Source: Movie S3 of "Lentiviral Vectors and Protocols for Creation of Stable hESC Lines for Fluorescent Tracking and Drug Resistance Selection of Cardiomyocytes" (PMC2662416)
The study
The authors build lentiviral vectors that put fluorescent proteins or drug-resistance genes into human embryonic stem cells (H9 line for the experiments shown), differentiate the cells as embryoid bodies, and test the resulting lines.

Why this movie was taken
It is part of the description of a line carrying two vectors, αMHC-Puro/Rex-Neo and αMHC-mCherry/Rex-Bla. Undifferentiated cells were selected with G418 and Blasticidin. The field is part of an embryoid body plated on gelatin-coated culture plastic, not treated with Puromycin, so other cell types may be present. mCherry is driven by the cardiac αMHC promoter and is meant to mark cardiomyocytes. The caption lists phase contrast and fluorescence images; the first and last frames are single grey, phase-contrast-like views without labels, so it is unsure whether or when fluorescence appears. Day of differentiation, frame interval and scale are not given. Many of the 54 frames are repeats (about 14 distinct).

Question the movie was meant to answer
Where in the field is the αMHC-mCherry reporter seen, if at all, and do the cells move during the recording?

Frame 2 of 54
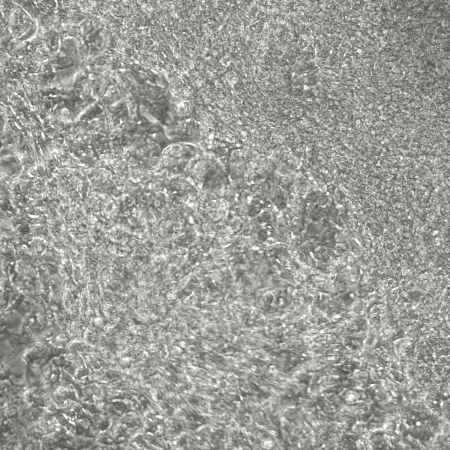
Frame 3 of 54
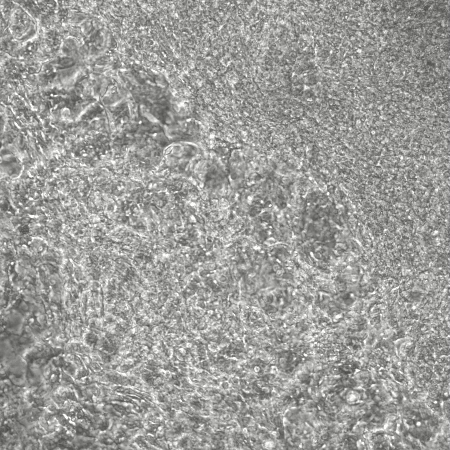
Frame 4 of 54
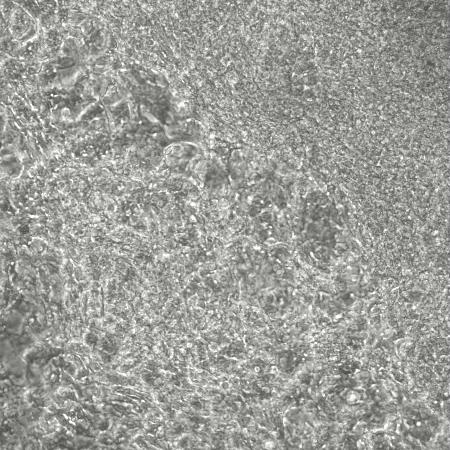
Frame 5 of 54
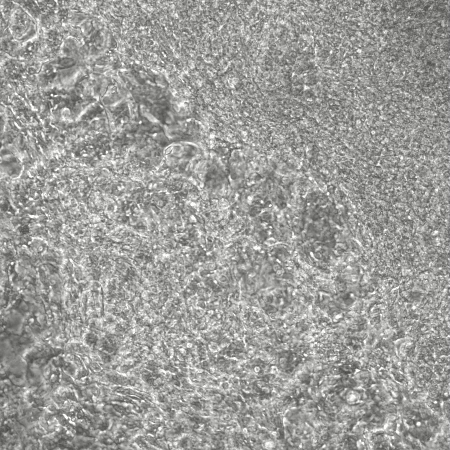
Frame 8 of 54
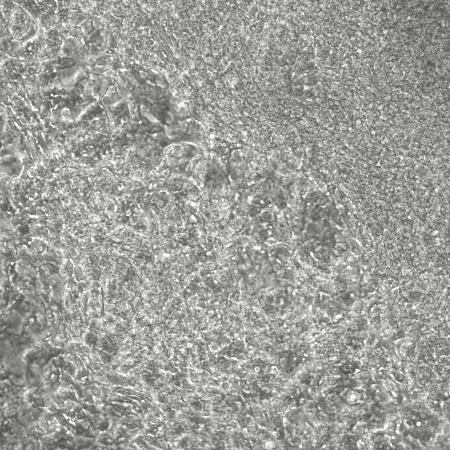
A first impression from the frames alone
The tissue contracts toward the brightest αMHC-mCherry cluster. In frame 2 fine cell texture smears into streaks that converge on one focus, and by frame 3 it is back near its starting place. My summary records the same pull toward the brightest mCherry cluster at frames 29-30; those frames are not on these sheets. Converging movement followed by recoil fits sarcomere shortening in coupled cardiomyocytes, and αMHC is a cardiac promoter. It is inference that the cluster generates the force: a thick, compliant region could also collect force made across the positive network. Phase contrast and fluorescence were recorded in sequence, so these may be two different beats.

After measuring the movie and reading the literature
Beating tissue shrinks around its bright heart-reporter patch
In one clump of human stem-cell tissue, two recorded beats both pull tissue inward toward the edge of its brightest heart-reporter patch, but a nearby edge of non-beating tissue explains the pattern about as well as reporter brightness does.

What cannot be settled comes first. This field has no calcium record, muscle stain, thickness measure or cutting test, so whether the bright cluster makes the force is untested. A control I could run partly went against that reading.

The motion itself is real in 2 of 2 recorded beats, in one field. The file is a nine-frame phase clip played three times, then a nine-frame mCherry clip played three times, so later repeats are copies. In frame 2 the lower-central tissue moves up to about 5 pixels while the upper right is still, and by frame 3 it is back within 0.26 pixel. The red clip shows the same pull at frames 29-31, strongest at frame 30. The two fields correlate at 0.88-0.89 unshifted.

Convergence is strongest in and beside the brightest tissue: mean divergence is -0.068 in phase and -0.093 at frame 30, against about -0.005 at rest. The exact focus is 26-28 pixels from the brightest point, which is itself carried along by 1.5-3.6 pixels.

That focus sits near a still, mCherry-negative edge, and most motion is one-sided toward it. In phase, distance to this edge predicts convergence (partial -0.45 to -0.59) better than brightness does (0.07 to 0.37). In the red beat frames brightness mostly does better (0.30-0.64 against -0.12 to -0.59), although distance wins at frame 31. Bright tissue converges more than dim at matched distance in 5 of 5 bins in both beats, though one phase difference is negligible. Rest frames also give brightness correlations of 0.29-0.62, so only the size of convergence, not its ranking, is specific to the beat. Sliding the bright mask within the positive band matches the phase result in 8% of positions.

The best reading is ordinary cardiomyocyte beating, shaped both by where reporter-positive muscle lies and by a stationary boundary. Thickness could explain brightness and motion together. In Movie S4 the whole spheroid converges in 4 of 4 beat pairs, but brightness predicts convergence in neither phase pair and weakly in the two GFP pairs; Movie S1 shows no net convergence. So the fine match does not repeat in 2 of 2 other movies opened.

The source paper reports spontaneously contracting mCherry cardiomyocytes in this movie and mCherry coincident with myosin staining in other embryoid bodies; its displacement maps are of single cells. PMC5583397 already maps convergence onto a myosin marker in iPSC cultures and separates active from passive motion. What remains new is one example with a live reporter, of low interest.

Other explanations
1. Compression against the still mCherry-negative mass on the left/lower side (about 45% as main shaper of the focus). For: most vectors point left; zero-motion point in frame 2 at (324,89), red level 52; distance predicts phase convergence better than brightness; dim tissue within 15 px of the edge converges by -0.057 / -0.047; the dark strip just outside converges by -0.016 in phase. Against: bright tissue converges more than dim at the same distance, and in frames 29-30 the zero-motion point lies in bright tissue.
2. Brightness marks thickness, and thick tissue shows more projected motion (about 35%). For: this looks like widefield fluorescence (inference), and the core is 10-17% saturated. No height data; cannot be tested here.
3. Drift, focus or codec artefact (<3%). Against: still upper-right field (0.07 px in the dimmest bin), local motion, 0.26 px maximum by block matching at rest. Streaks are motion blur during exposure (inference).
4. False flow in the featureless dark corner of the red frames: real there, up to 5.9 px even at rest; excluded from claims.

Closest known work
Nearest: PMC5583397 (opened by passages): optical flow of hiPSC-cardiomyocyte cultures; negative divergence marks contractile centres and correlates by tile with myosin IIa immunofluorescence, and separates active from passive motion. Same: convergence lies on muscle-marker-rich tissue and differs from the displacement maximum. Left as new: only that the marker is a live αMHC reporter in one hESC embryoid body, a small extension.
PMC7511828 (opened by passages): motion vectors in hiPSC-cardiomyocyte sheets; the central region may be passively stretched; no such reporter map in the passages read.
PMC5940117 and PMC10643565 (opened by passages): motion of differently shaped cardiomyocyte groups and of clusters in hydrogel; no reporter comparison seen.
PMC10964252 (not opened, abstract only): PIV contractility of cardiac organoids.

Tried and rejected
Line-intersection focus: (253,95) phase, (304,96) and (262,106) red; estimates differ by 40-50 px because motion is one-sided. First block-matching divergence gave phase rho 0.09 with brightness, with the blurred core masked; replaced by dense flow checked on an imposed field, giving 0.44 and 0.56-0.66. On a tile grid the phase value is 0.28-0.51 depending on smoothing. These rank correlations are no longer used as evidence of beat-specific matching because rest pairs give 0.29-0.62. Dense flow at rest still shows up to 1.8 px in phase and 5.9 px in dark red background. Whole-image brightness correlation is weaker, 0.22 phase and 0.31-0.42 red. Core packing: core-to-upper-band red rises 11% at frame 30 and is 4% at frame 32, but core-to-field is again 12% at frame 36 after relaxation, so bleaching and saturation make it unusable. Movie S1: brightness correlation changes sign with beat direction (0.19, -0.25, -0.26), with no shared convergence.

